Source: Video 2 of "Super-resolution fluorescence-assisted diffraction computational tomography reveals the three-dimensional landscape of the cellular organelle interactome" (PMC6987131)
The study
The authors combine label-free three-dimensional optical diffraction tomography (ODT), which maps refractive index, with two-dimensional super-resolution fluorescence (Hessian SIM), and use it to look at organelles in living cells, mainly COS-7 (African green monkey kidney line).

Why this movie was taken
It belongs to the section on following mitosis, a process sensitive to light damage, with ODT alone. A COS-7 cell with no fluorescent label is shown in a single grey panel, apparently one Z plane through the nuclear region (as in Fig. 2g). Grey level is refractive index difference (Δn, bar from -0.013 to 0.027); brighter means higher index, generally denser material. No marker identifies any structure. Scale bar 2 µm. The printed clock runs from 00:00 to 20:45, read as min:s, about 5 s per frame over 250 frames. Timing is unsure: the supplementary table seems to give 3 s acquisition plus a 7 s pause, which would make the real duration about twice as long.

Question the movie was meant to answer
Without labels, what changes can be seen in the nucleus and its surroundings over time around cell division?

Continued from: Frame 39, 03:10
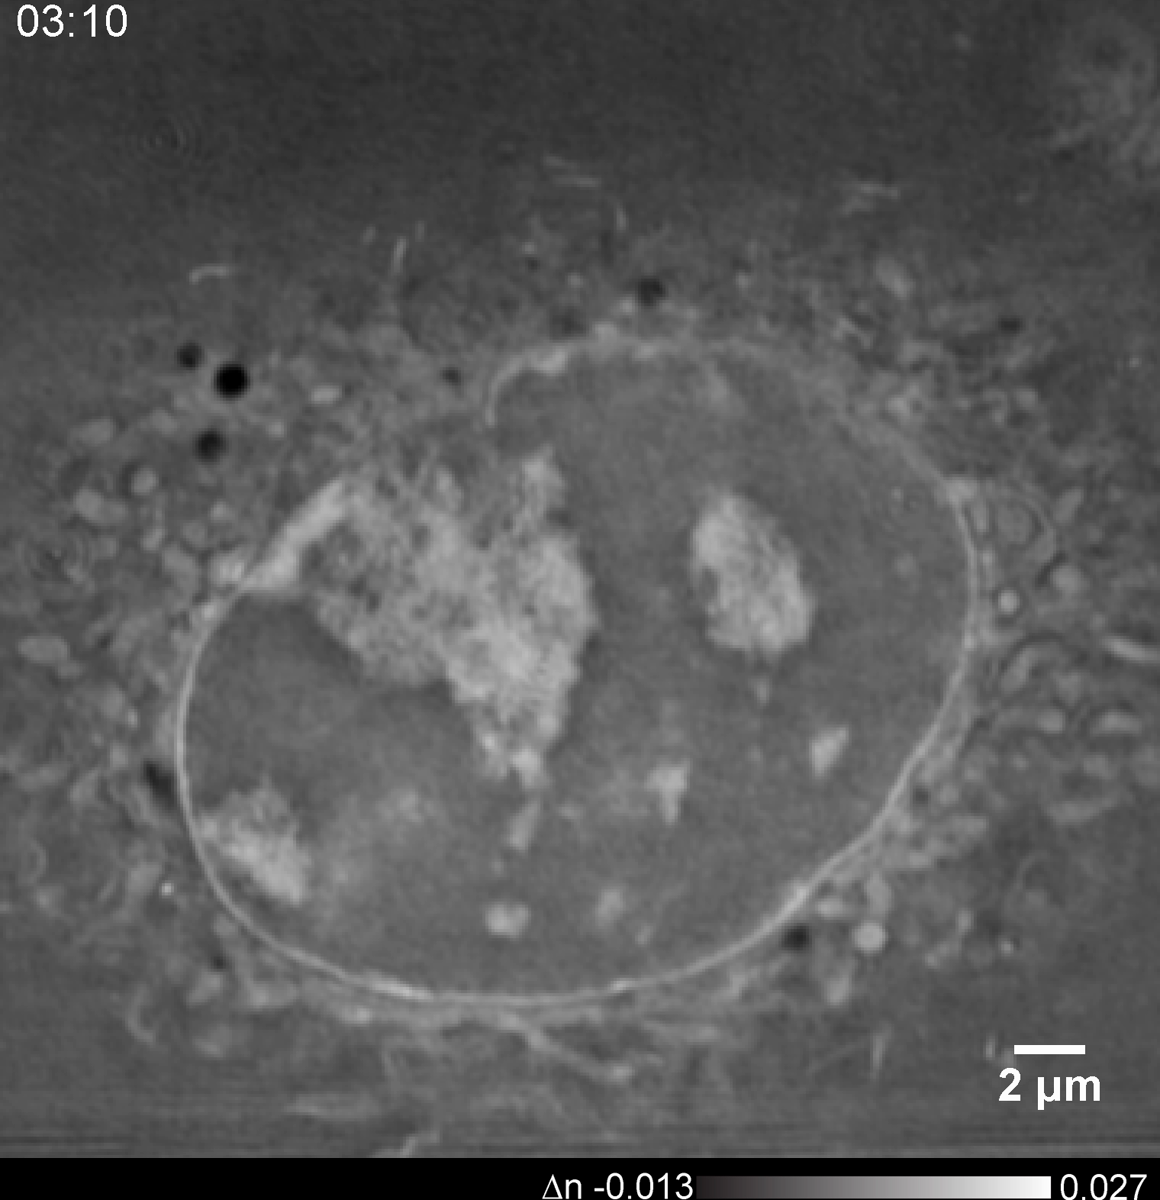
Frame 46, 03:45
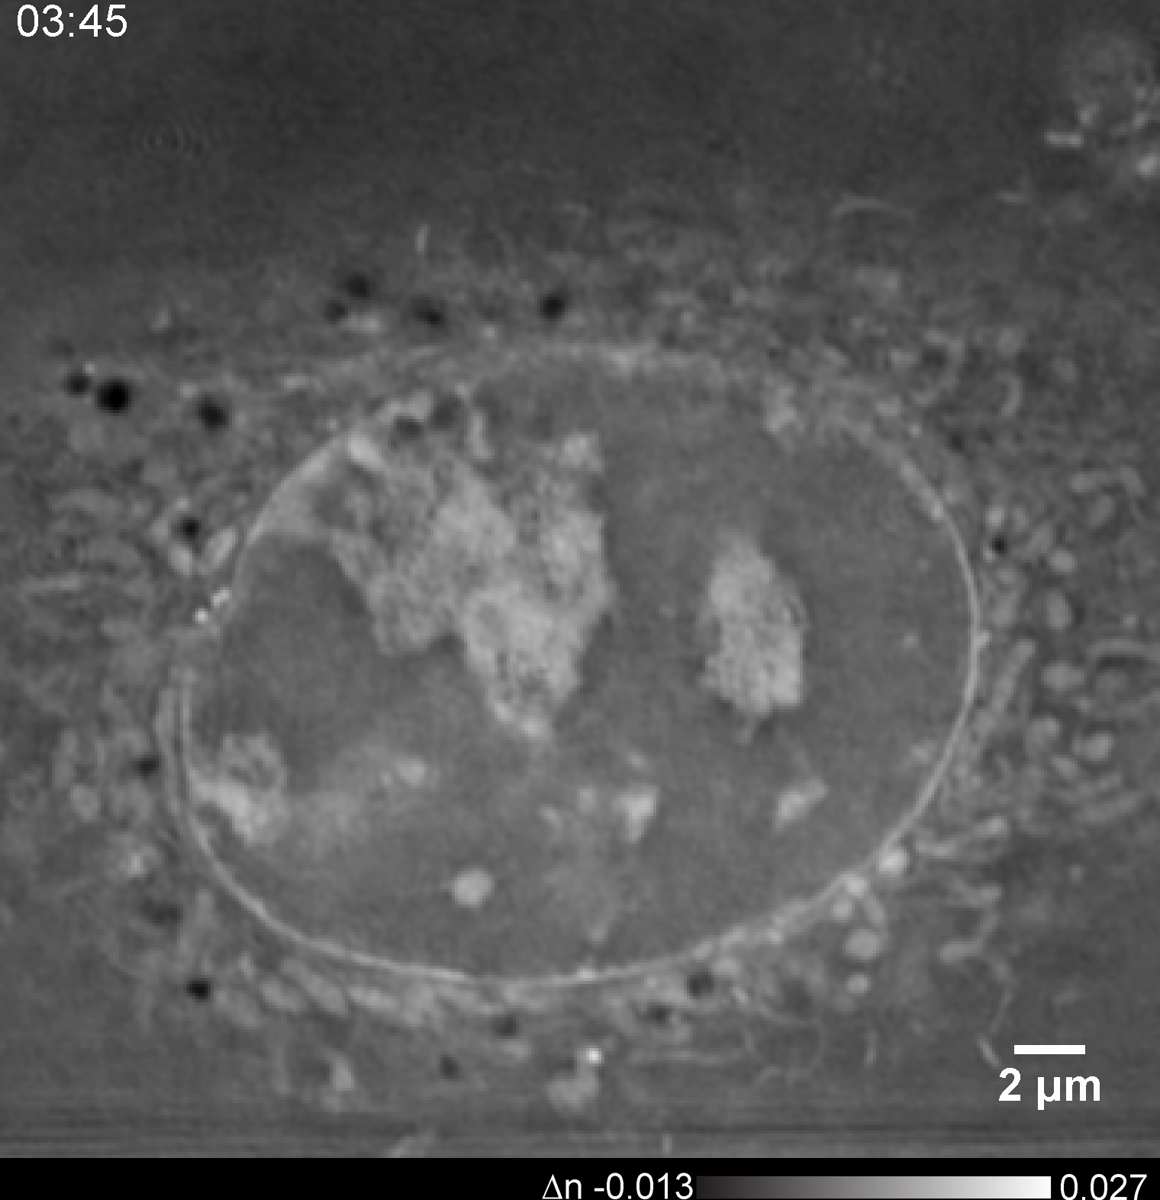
The cell keeps turning its nucleus clockwise, but more slowly: left-hand nucleoli rise and right-hand ones sink, by about 10° in 35 printed seconds.

The curled lip of the upper notch is lost within the first 5–10 s, and the thick envelope patch thins as its edge smooths. So the envelope relaxed or tilted; a reversible infolding now looks likelier than rupture. Contact with the large nucleolus remains indistinct, and small low-index vesicles appear beside it, perhaps in a cytoplasmic pocket or overlapping in depth.

The left envelope becomes the new site of deformation. From about 03:30 a second contour runs alongside it, under 1 µm away, perhaps an envelope fold or a flattened ER sheet or mitochondrion. Very dense dots, possibly lipid droplets, sit at its upper end, where the rim then dents inward and blurs. Such shifting dents fit local cytoskeletal pushing or pulling.

The large nucleolus's detached tail fades, probably by leaving the plane. The main nucleoli persist, and no chromosome threads appear, so mitotic entry is still not shown.

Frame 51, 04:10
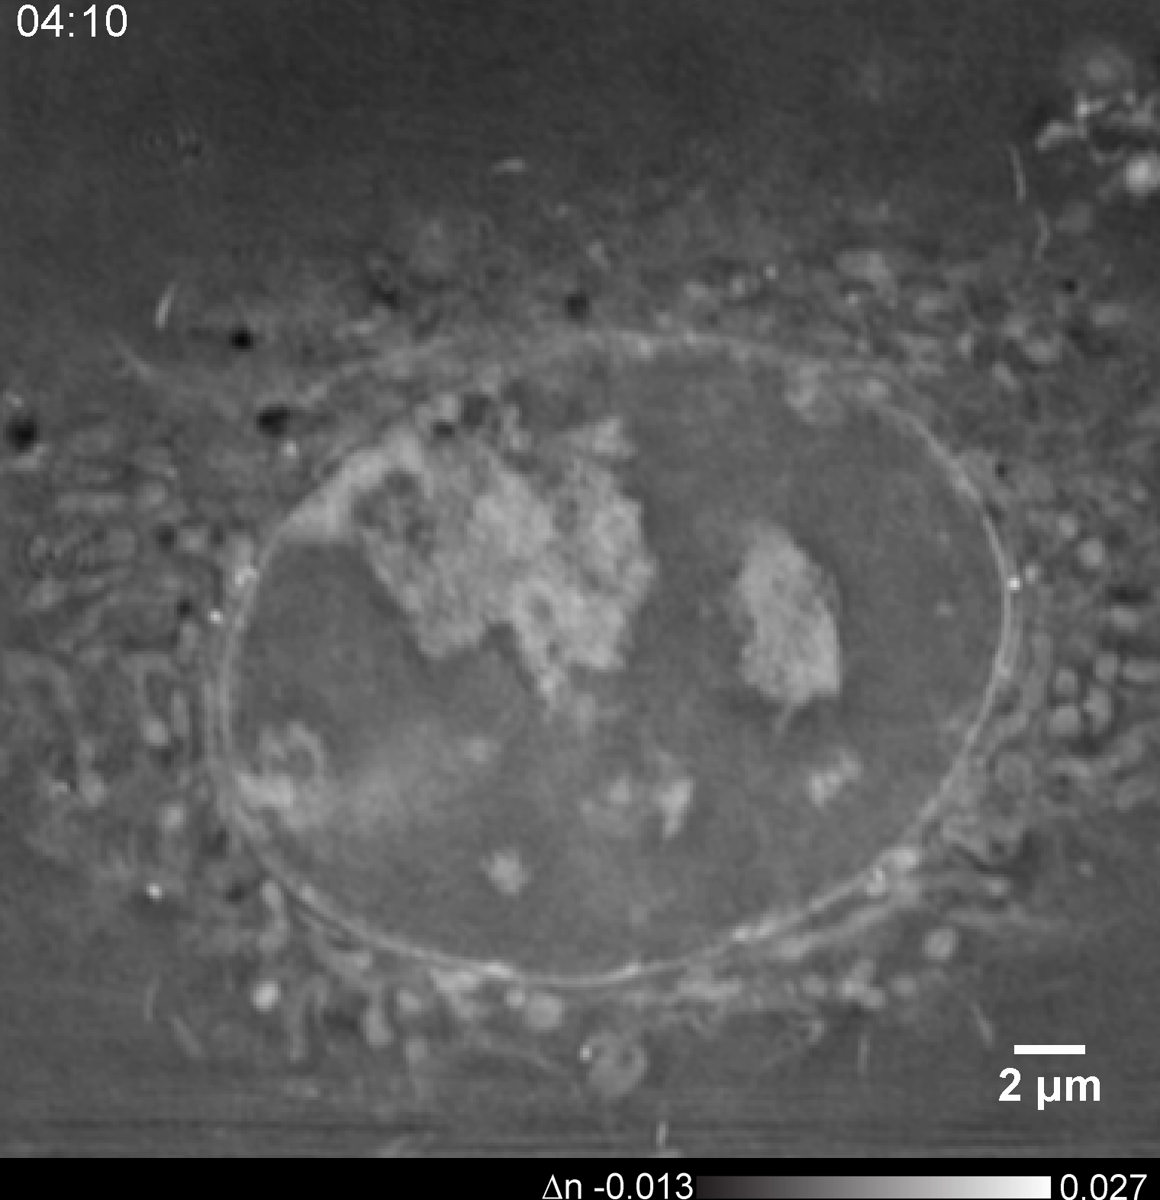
The cell has nearly stopped turning its nucleus and instead shifts it to the right by about 1 µm, mostly in the first 15 printed seconds. Nucleoli on all sides move by similar amounts, with no clear circling. Rotation and sliding are thus separable again, fitting a shifting balance of cytoskeletal forces.

The blurred left envelope is smooth by 03:50, so that dent was transient. The second contour follows the rim and keeps its spacing, favouring an envelope fold or perinuclear ER over a loose mitochondrion. The low-index vesicles beside the large nucleolus also travel with the nucleus, supporting a cytoplasmic pocket.

A larger low-index vesicle runs nearly 3 µm leftward, against the nucleus, probably along a track; most of those below the nucleus vanish, through departure or a changed plane.

The large nucleolus shows clearer pores and a shortened lower tip, perhaps a slightly different slice. It persists, no chromosome threads appear, and mitotic entry is still not shown.

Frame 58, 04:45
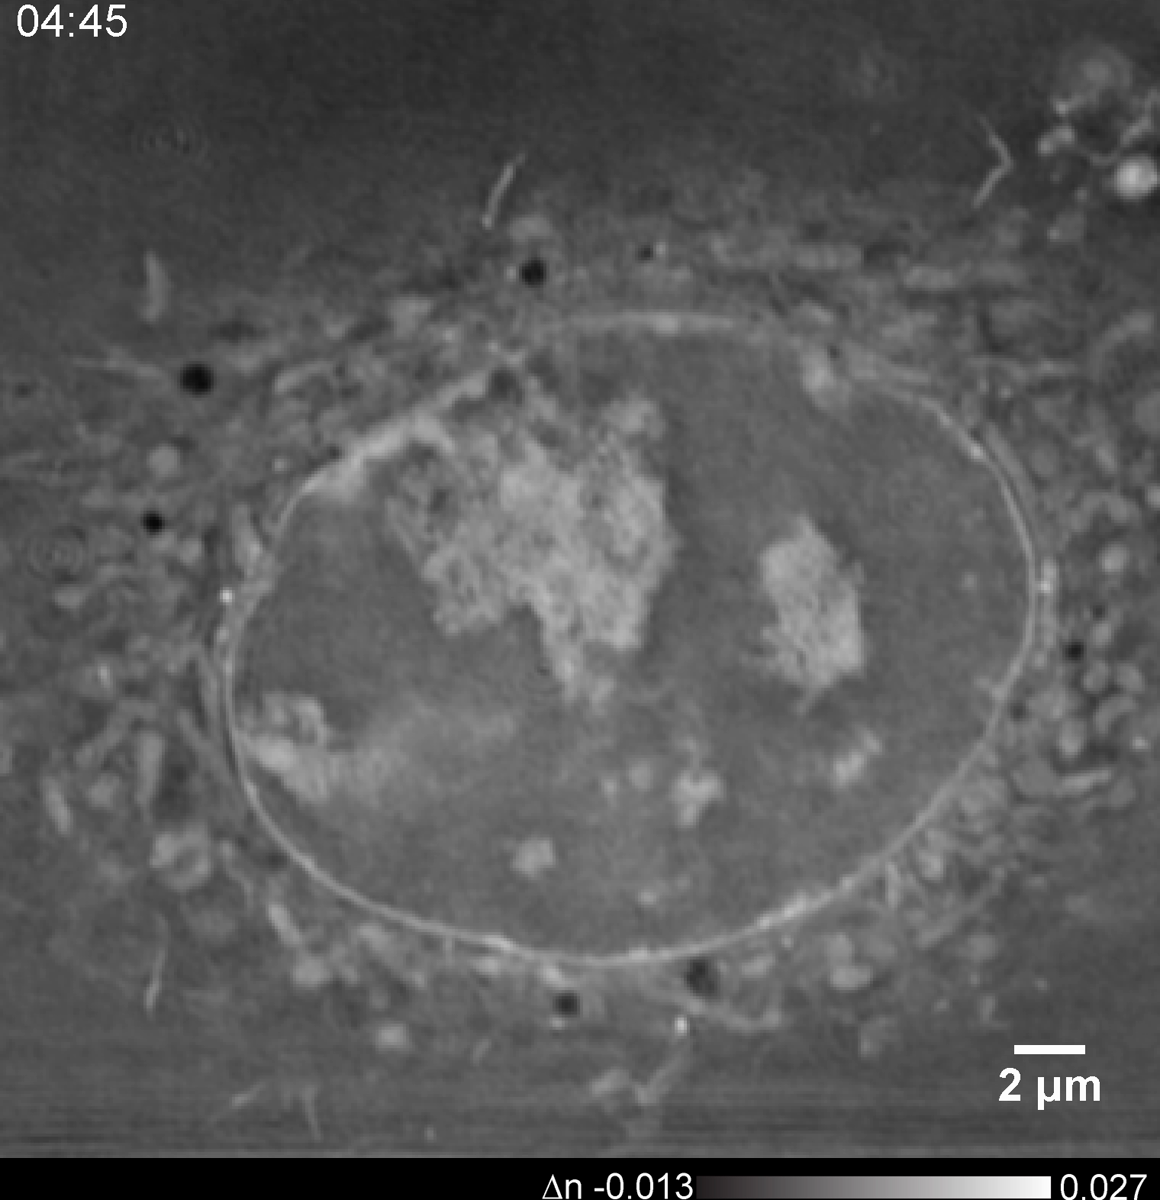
The cell has all but stopped turning its nucleus and again slides it, by about 0.8 µm up and to the right, mostly in the second half of the interval. Nucleoli on every side shift together, with at most a degree or two of clockwise turn. The right envelope moves out more than the left follows, so the nucleus widens by about 0.5 µm, probably through uneven cytoskeletal force or a slight tilt.

On the left, the second contour no longer tracks the rim: strands now splay away from it, and an oval body, possibly a mitochondrion, lies against the envelope. This weakens my preference for an envelope fold and suggests separate perinuclear membranes or organelles.

The dense patch beside the large nucleolus thins to a band, and the rim there sharpens up to the low-index pocket, where a short gap remains. That fits an infolding better than rupture, as does the still distinct nucleoplasm. The nucleoli persist and no chromosome threads appear, so mitotic entry is still not shown.

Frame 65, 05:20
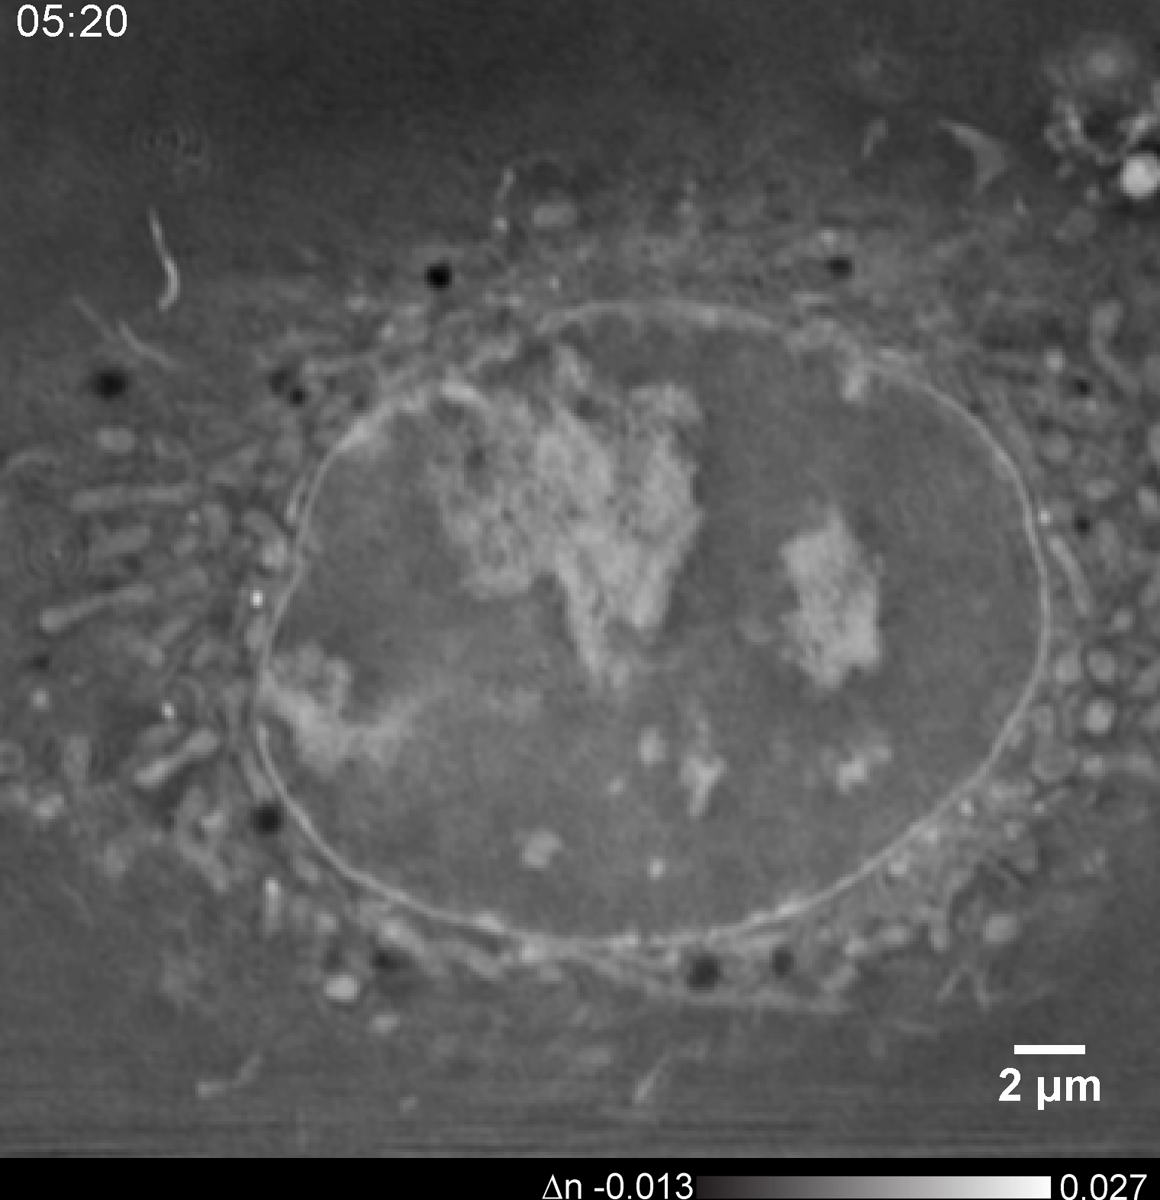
The cell shifts its nucleus about 0.4 µm to the right and slightly farther upward, with about 4° of clockwise turn, nearly all in the second half. The left envelope moves in more than the right moves out, mostly in the first 15 printed seconds. The nucleus therefore loses the 0.5 µm of width it had just gained, so that widening was reversible, through elastic shape change or tilt.

The left nucleolus, which had trailed a hazy arm, becomes a compact, curved body touching the rim. It probably came into the plane rather than condensed. At the upper left, the low-index pocket is no longer distinct, but the rim still ends in two offset lips, so a fold remains likelier than a tear.

One low-index vesicle left of the nucleus moves about 1 µm inward, then over 3 µm outward. This reversal fits opposing dynein and kinesin motors on microtubules, though neither is labelled. Another slides leftward over the top again.

Nucleoli persist and no chromosome threads appear, so mitotic entry is still not shown.

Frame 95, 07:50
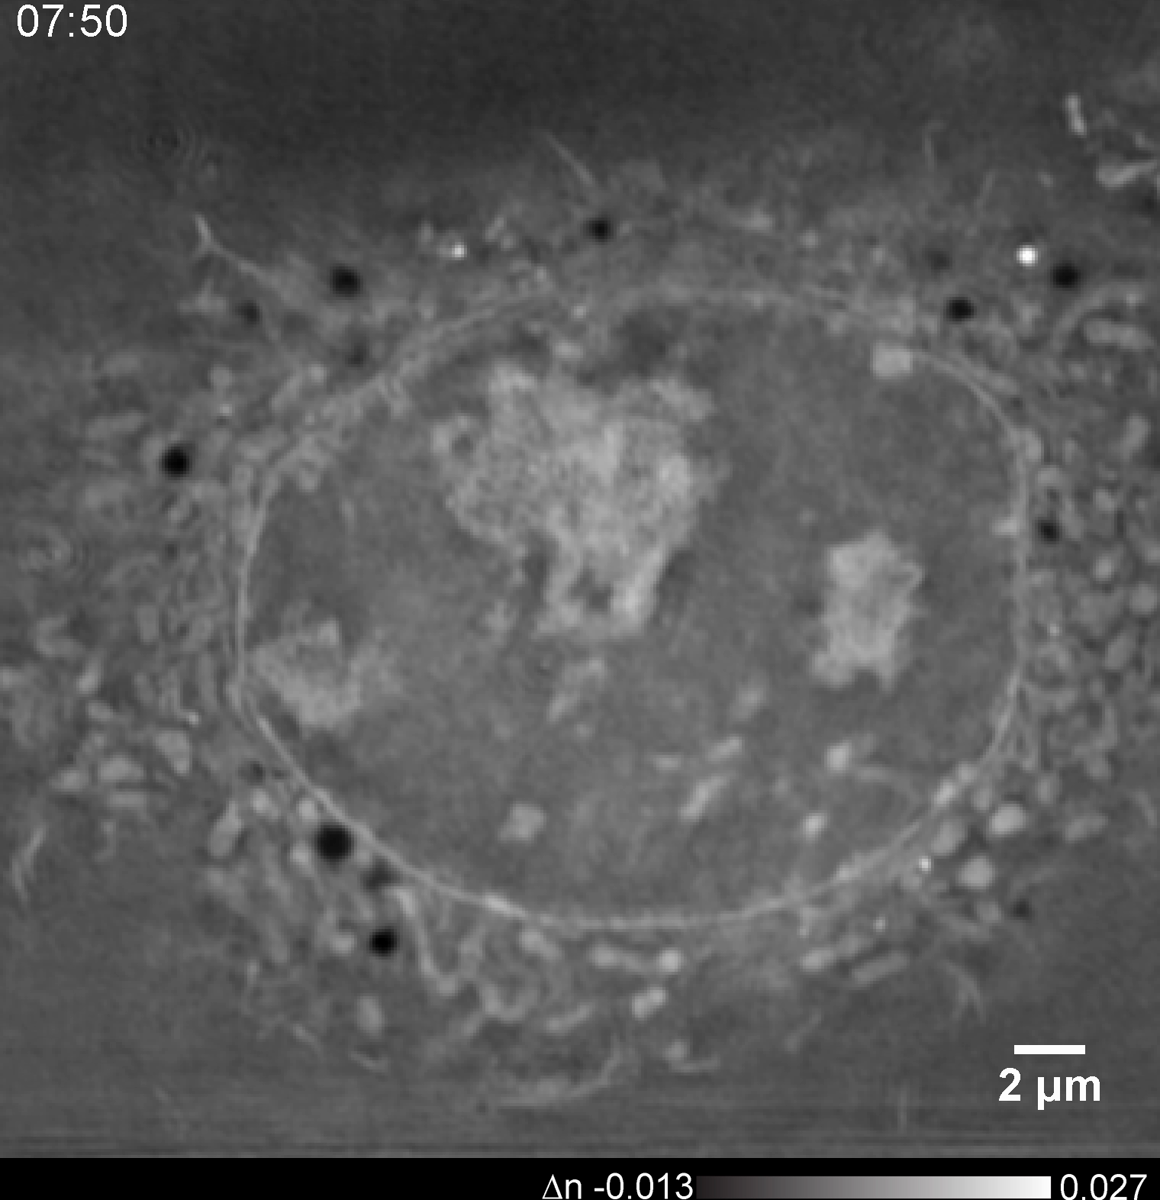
The cell now turns its nucleus only about 5° clockwise in 2.5 printed minutes, far less than in the earlier bouts, but deforms it strongly. Around 07:00 the right envelope is pressed nearly flat, narrowing the nucleus by almost 2 µm, and most of the width is back by 07:25. A brief cytoskeletal squeeze on an elastic nucleus fits, though tilt could add to it. In HeLa cells, reversible inward dents increase in late G2 and early prophase, away from and independent of microtubule bundles, perhaps through pull from chromatin (PMC10338514), so the force need not come from outside. The right nucleolus ends almost 2 µm nearer that envelope, so the contents do not move as a perfectly rigid body.

At the upper left, the upper lip hooks inward again from about 06:15 to 06:55, a second round of the earlier notch. Then the dense patch thins, blurred strands follow a fuller contour, and the large nucleolus loses contact with the rim. A fold that forms and relaxes still seems likelier than a tear.

More small dense bodies appear in the lower nucleus. Early nucleolar remodelling or chromatin condensation is possible, but a changed slice is equally plausible. The envelope is largely intact and the main nucleoli persist, so mitotic entry is still not shown.

